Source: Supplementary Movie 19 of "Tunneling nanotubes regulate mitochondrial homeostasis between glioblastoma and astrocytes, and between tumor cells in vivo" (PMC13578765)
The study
The authors ask whether tumour cells are joined by thin cell-to-cell connections (tunneling nanotubes, TNTs) and whether mitochondria pass between cells, in culture and in living animals.

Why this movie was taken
It is part of the live-animal work on whether and how such connections arise. Human head and neck cancer cells (HN12) were injected into the tongue of anaesthetised immunodeficient (nude) mice as a 1:1 mix: donors with mitoGFP (mitochondria) and LifeAct-BFP2 (actin), and acceptors with mCherry-F-tractin (actin). Tumours were filmed by intravital two-photon microscopy. Green should be mitoGFP. Magenta is probably donor actin, red probably acceptor cells and cyan fibres probably collagen, but no colour key for this movie was available. The left panel is a wider view (scale bar 30 µm) and is black in the last frame; the right is a magnified view (15 µm). There are 10 frames, about 7 distinct. No clock is printed; the general methods give 2 or 5 min intervals, but the interval here is not stated.

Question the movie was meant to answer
How do the edges of neighbouring tumour cells, any links between them, and the labelled mitochondria change over time?

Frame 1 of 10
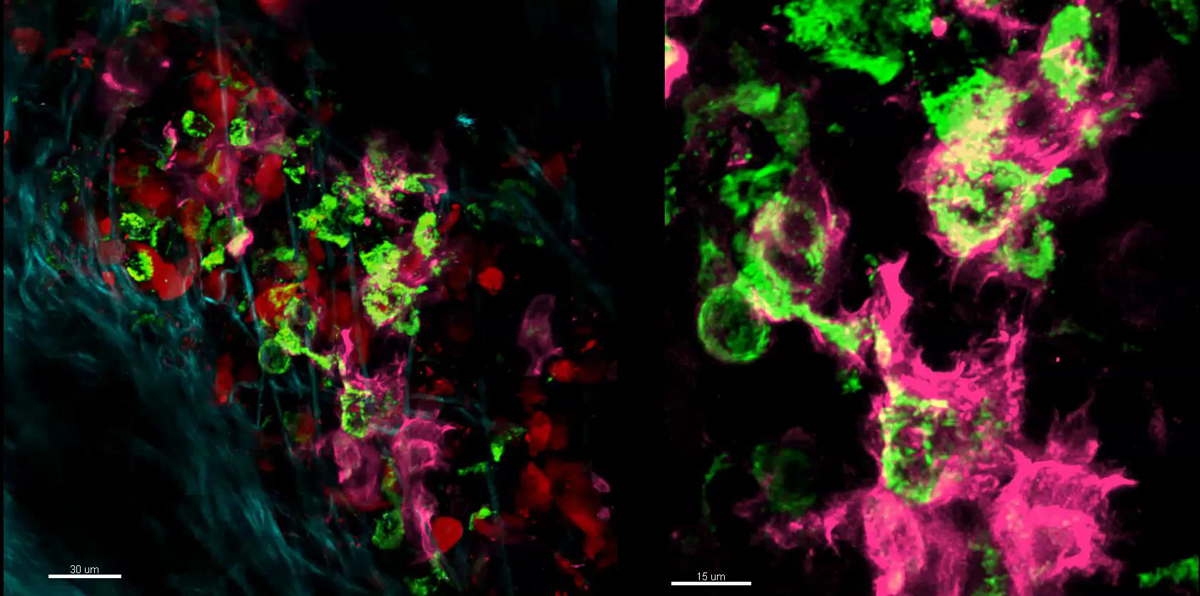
This is a living tongue tumour, in which HN12 carcinoma cells crowd among what are probably collagen fibres. Donor cells report their mitochondria with mitoGFP and, probably, their actin with LifeAct-BFP2; the likely acceptors, marked by mCherry-F-tractin, lie intermingled with them. Actin polymerisation pushes protrusions from the cell edge, while motors carry mitochondria mainly along microtubules. In culture, TNTs can arise when a protrusion reaches another cell or when touching cells separate and draw out a thread. The movie can test which edges extend, retract or join, and whether mitochondria follow.

At this moment the donors are far from smooth-edged. The central cell keeps its mitochondria around a dark, probably nuclear, space, while its actin is concentrated in a concave border and a stout protrusion nearly 20 µm long that carries little mitoGFP. A neighbouring donor sends a mitochondria-filled process, roughly 20 µm long and a few micrometres wide, toward that protrusion's base. This is broader than a typical TNT, so it may be an ordinary cell extension, and contact or overlap in depth cannot be separated from a continuous cytoplasmic link. The magnified view leaves out the acceptor and collagen signals, but the wide view places acceptors close by. One beside the neighbouring donor and one standing apart already overlap mitoGFP, either as mitochondria received earlier or as donor signal lying above or below; one frame cannot tell which.

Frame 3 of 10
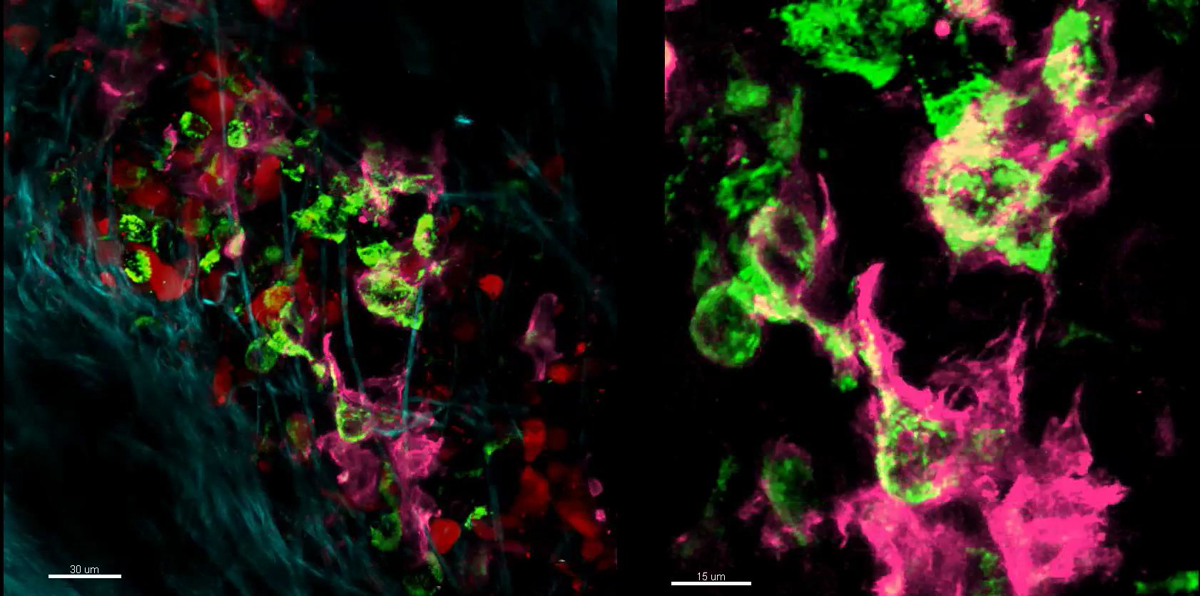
The donors remodel their actin edges much faster than they redistribute their mitochondria. The central cell's stout protrusion slims into a curved, tapering arm continuous with its concave border. Across the rest of that border the cell opens into a thin, perforated sheet edged with fine spikes, its far corner now drawn to a point. Local actin assembly and contraction probably act together here, with tension between anchored corners helping to keep the border concave.

From the donor facing this cell, where there were only short spikes before, a faint actin thread roughly 10 µm long now reaches toward that pointed corner. The two tips come within a few micrometres but do not visibly join. The thread could be a new extension or a retraction fibre, and it carries no evident mitoGFP.

Mitochondria remain mostly around the central cell's nucleus, with some along the arm's base. The neighbour's mitochondria-filled process still lies beside that base, without clear transfer.

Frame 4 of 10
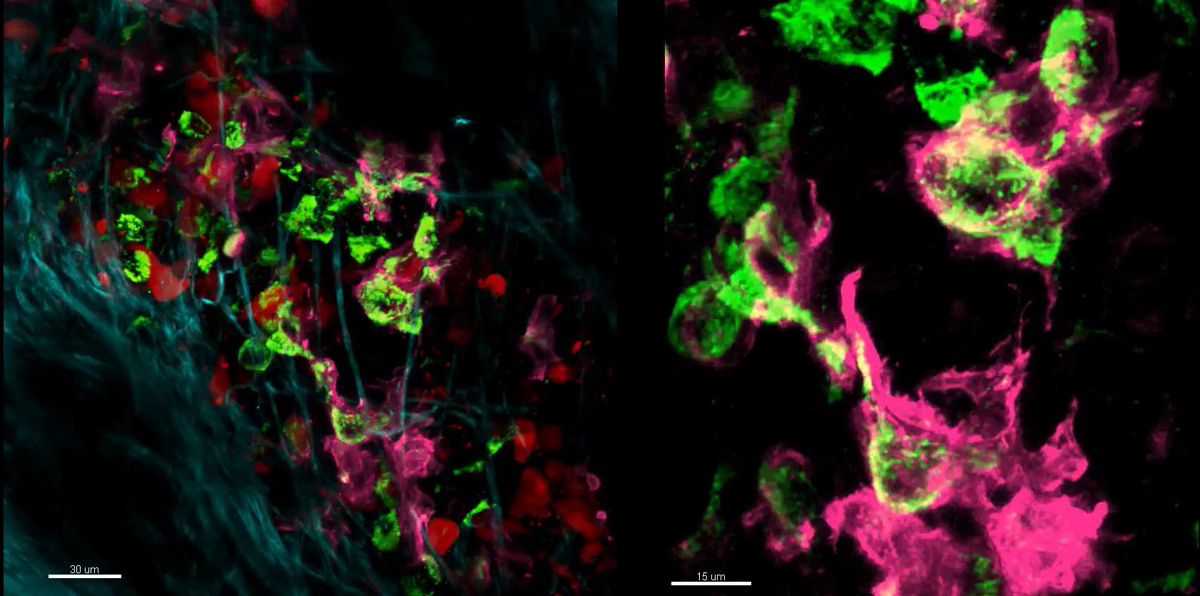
The central donor is pulling in the sheet's pointed corner and reorganising its actin into fewer, thicker strands. The small holes give way to one larger opening framed by actin-rich bands, as expected if contraction gathers a thin, partly attached sheet into cables, although tearing or folding in depth could look similar. The dense part of the corner has dropped back about 5 µm, yet hair-thin actin threads still reach roughly as far as the old tip. They look like retraction fibres, left where the membrane is still anchored, though fresh filopodia remain possible.

The facing donor's thread persists but reaches slightly less far, so the gap has not been bridged. The two sets of threads pass within a few micrometres without visibly joining.

In the curved arm, mitochondria now form a narrow file along the side nearest the neighbour's process. The file has not advanced toward the tip, and no mitochondria visibly pass between the cells.

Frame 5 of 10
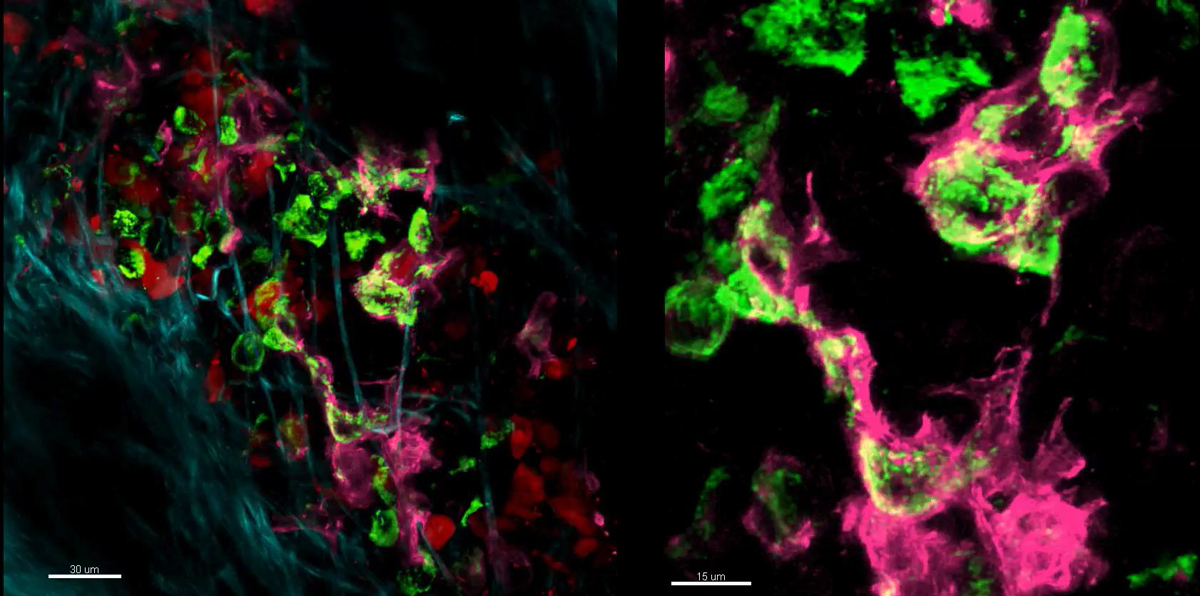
The central donor abruptly withdraws its tall actin arm, by roughly 10 µm, and the shortened, blunter arm now lies against the neighbour's mitochondria-filled process. Loss of tip adhesion followed by actomyosin contraction is the likely cause, though bending in depth could add to the shortening. MitoGFP and actin now overlap where the arm meets the process, but mitochondria of both donors bear the same label, so closer apposition cannot be read as transfer.

The concave border loses its thick band and becomes ragged, and one strand framing the large opening now ends freely, suggesting that the strand broke or detached.

The corner's longest hair-thin threads have gone, favouring retraction fibres or short-lived filopodia. The facing donor's thread keeps its length but now lines up with the corner, leaving faint, broken actin signal across about 5 µm. A probable collagen fibre spans this gap in the wide view and may guide both edges; a continuous link is not shown.

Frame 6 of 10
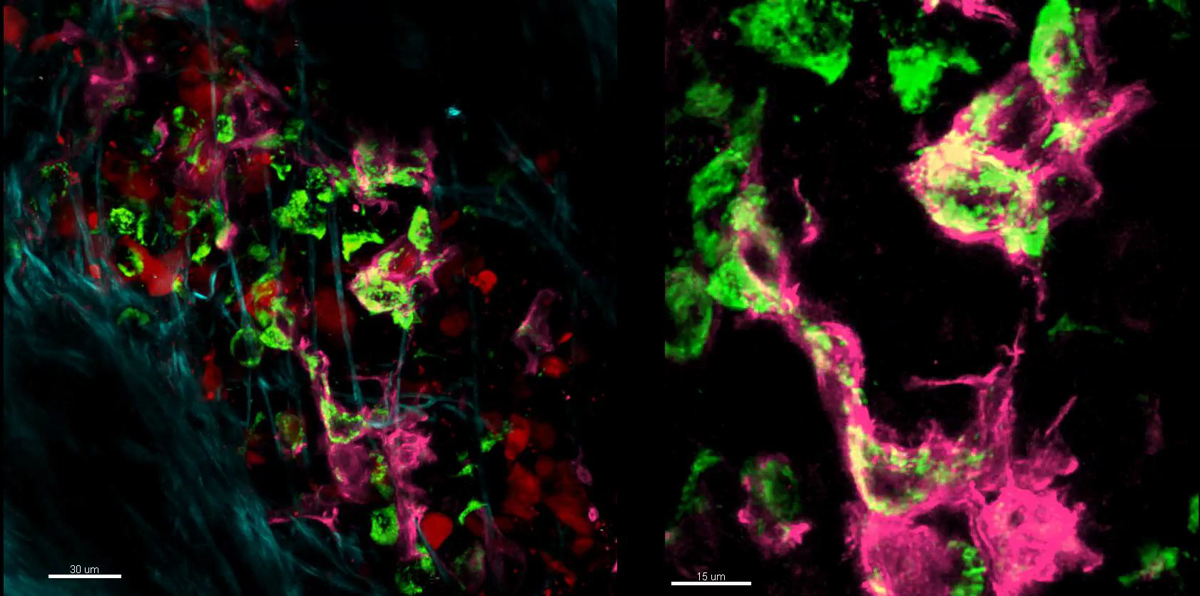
The central donor swaps sheet for thread: its perforated corner collapses into a narrow column with a free side strand, while a fine actin thread now rises about 7 µm beyond the old tip. Because this thread lies ahead of the earlier edge, new actin-driven extension is likelier than a retraction fibre, although a strand shifting into view is possible. It already carries a short hooked side branch of its own. The facing donor's thread stays about as long but turns kinked and knobbly, suggesting slackened tension. The two tips now lie side by side, roughly 3 µm apart, with no visible junction and no clear mitoGFP in either.

The shortened arm and the neighbour's process now form one smooth, actin-lined band with a nearly continuous file of mitochondria. This strengthens the case for close apposition, but not for shared cytoplasm.

Beside the neighbour, an actin spike loses its broad base and looks detached. It keeps the small mitoGFP streak it has held since the first view, so the streak moves with the spike. That makes mitochondria inside this protrusion likelier than a chance overlap in depth.

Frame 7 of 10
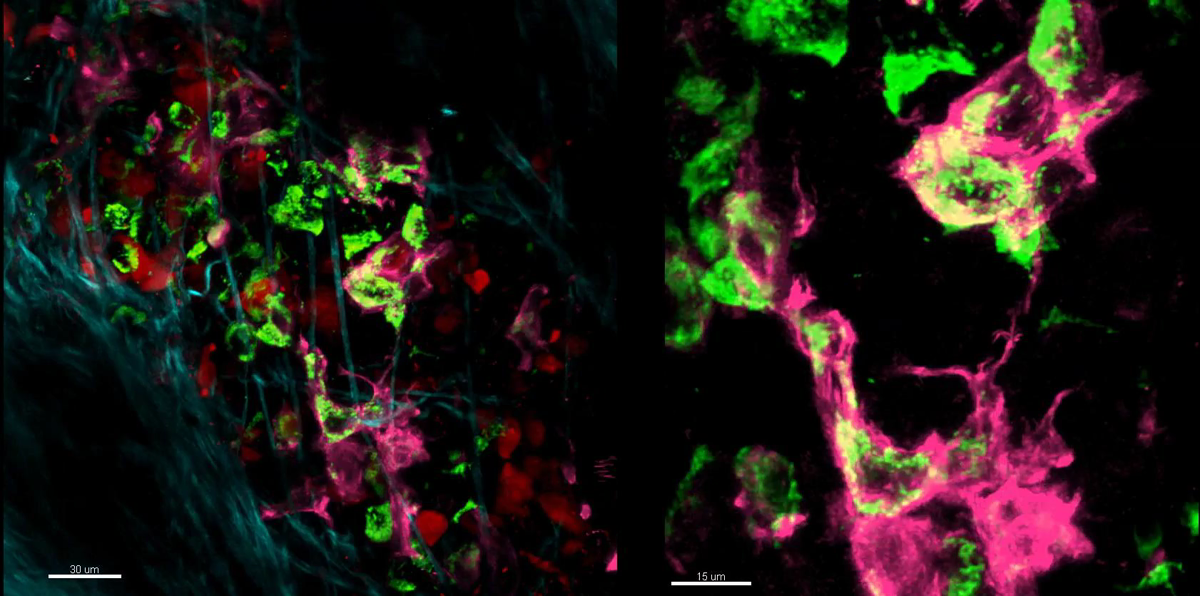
The two donors reaching toward each other come closer than in any earlier view, but a finished bridge is not shown. The central cell's thread now rises level with the facing donor's blunt tip, and the two still run side by side, about 2 µm apart, with only a faint trace of actin signal between them. Together they span the gap of about 20 µm. Because each cell had already put out a thread, this fits two protrusions finding each other better than touching cells drawing apart. Tip adhesion may be starting, but overlapping filopodia would look the same here. In HeLa cells, twisted pairs of filopodia joined through N-cadherin can stay closed-ended (PMC13237313), so even real contact need not open a channel.

A speck of mitoGFP sits at the thread's root in the facing donor, but none is clear farther along. Both partners also appear to be donors.

The arm and the neighbour's process lose their smooth outline: mitochondria cluster in a rounded swelling behind a narrow, actin-rich neck, and the file joining that swelling to the neighbour thins markedly. The detached spike keeps its mitoGFP, though fainter.

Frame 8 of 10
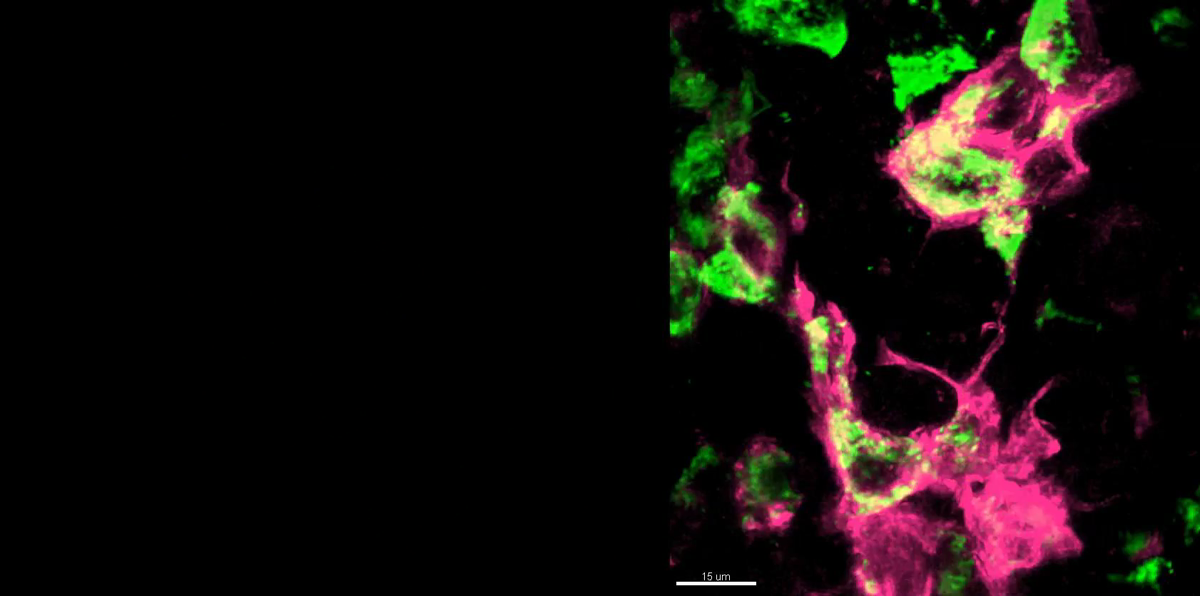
The two donors' threads now fall into a single line, so a bridge becomes more plausible, but it is not a proven continuous one. The central donor's part is thick and runs up from the column; about 5 µm short of the facing cell, a stretch of roughly 2 µm fades almost to background. The weak point previously lay between the side-by-side tips, so the link is still being remodelled or dips out of depth. The small side hook belongs to the central donor's thread, which bore it before the tips drew level, so it is probably a side filopodium rather than the meeting point. Fusion remains unproven.

The facing donor tapers into a mitochondria-packed cone at the thread's root, with a speck of mitoGFP some 2–3 µm farther along. In the central cell, mitochondria gather beneath the column. They are thus near both ends, with none shown crossing.

The concave border smooths into an even arc, and the thickened side strand meets the thread at a Y-shaped fork, as expected if contraction has restored tension.

The file of mitochondria to the neighbour breaks, leaving a gap of a few micrometres. The cluster at its far end stays with the arm, beneath a free actin tip. It may have belonged to the central cell all along, so exchange is not shown.

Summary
In this tongue tumour, HN12 donors continually rebuild their actin edges, extending and retracting protrusions through, probably, polymerisation, adhesion and contraction. Mitochondria stay mostly around nuclei and enter broad extensions more readily than threads. In frame 1 the central donor has a stout actin arm, and a neighbour's mitochondria-filled process lies near its base. By frame 3 the donor has spread a perforated sheet with a pointed corner, and a facing donor has put out a thread toward it. The corner retracts in frame 4, and the arm shortens against the neighbour's process in frame 5. In frame 6 the sheet collapses to a column and a new thread rises beside the facing donor's. In frame 7 the two threads lie about 2 µm apart, joined only by faint signal; in frame 8 they form one line of about 20 µm, still with a nearly empty stretch of about 2 µm, while the mitochondrial file between arm and neighbour breaks. The interval is unstated; 2 or 5 min steps would make the seven distinct views span about 12–30 min. The wide view runs one view ahead of the magnified one after frame 1.

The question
The movie answers partly. Donor edges change at every step, and frames 3–8 show protrusions from two cells approaching until they line up, which suggests that protrusions meet rather than that touching cells draw apart. A continuous, lasting bridge is not established: the weak point lies between the tips in frame 7 and near the facing cell in frame 8. Membrane fusion and an open channel are not shown, and overlapping filopodia remain possible. Mitochondria line up in the arm (frames 4–7) and gather at both ends of the thread (frames 7–8), with a speck 2–3 µm into its root, but none clearly crosses. Both linked cells appear to be donors with the same mitoGFP, so donor-to-acceptor transfer is not tested there. In the wide view two acceptor-labelled bodies overlap mitoGFP from frame 1 onward, but overlap in depth is possible and no arrival is seen.

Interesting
Mitochondria in the facing donor go from a rounded mass to a cone pointing into the thread, as others collect beneath the central cell's column (frames 5–8). This could be loading before transport, or simply cytoplasm pulled by tension. Confidence is moderate for the shape change and low for loading. Photoconverting mitochondria in one partner, or cutting the thread with a laser, would separate these.

The threads meet along a probable collagen fibre that spans the gap in every wide view, from before either thread formed, so matrix may guide protrusions to each other. A second fibre crossing open space gives no actin signal, so the threads are unlikely to be fibre signal leaking through. Confidence in guidance is low, with one event and uncertain depth. Comparing thread and fibre directions in three dimensions, with and without collagenase, would test it.

A mitochondrial cluster first attributed to the end of the neighbour's process stays with the central cell's arm when the file thins (frame 7) and breaks (frame 8). It could have been exchanged between donors, have moved up from the central cell, or have belonged to that cell all along. Confidence in exchange is very low. A membrane marker and differently labelled mitochondria in each cell would show whose they are.

A thin actin spike beside the neighbour carries a small mitoGFP streak that moves with it in every view and appears as two dots in frame 8. This suggests that mitochondria can occupy a thin protrusion here, with moderate confidence. Optical sections through the spike would exclude overlap in depth.

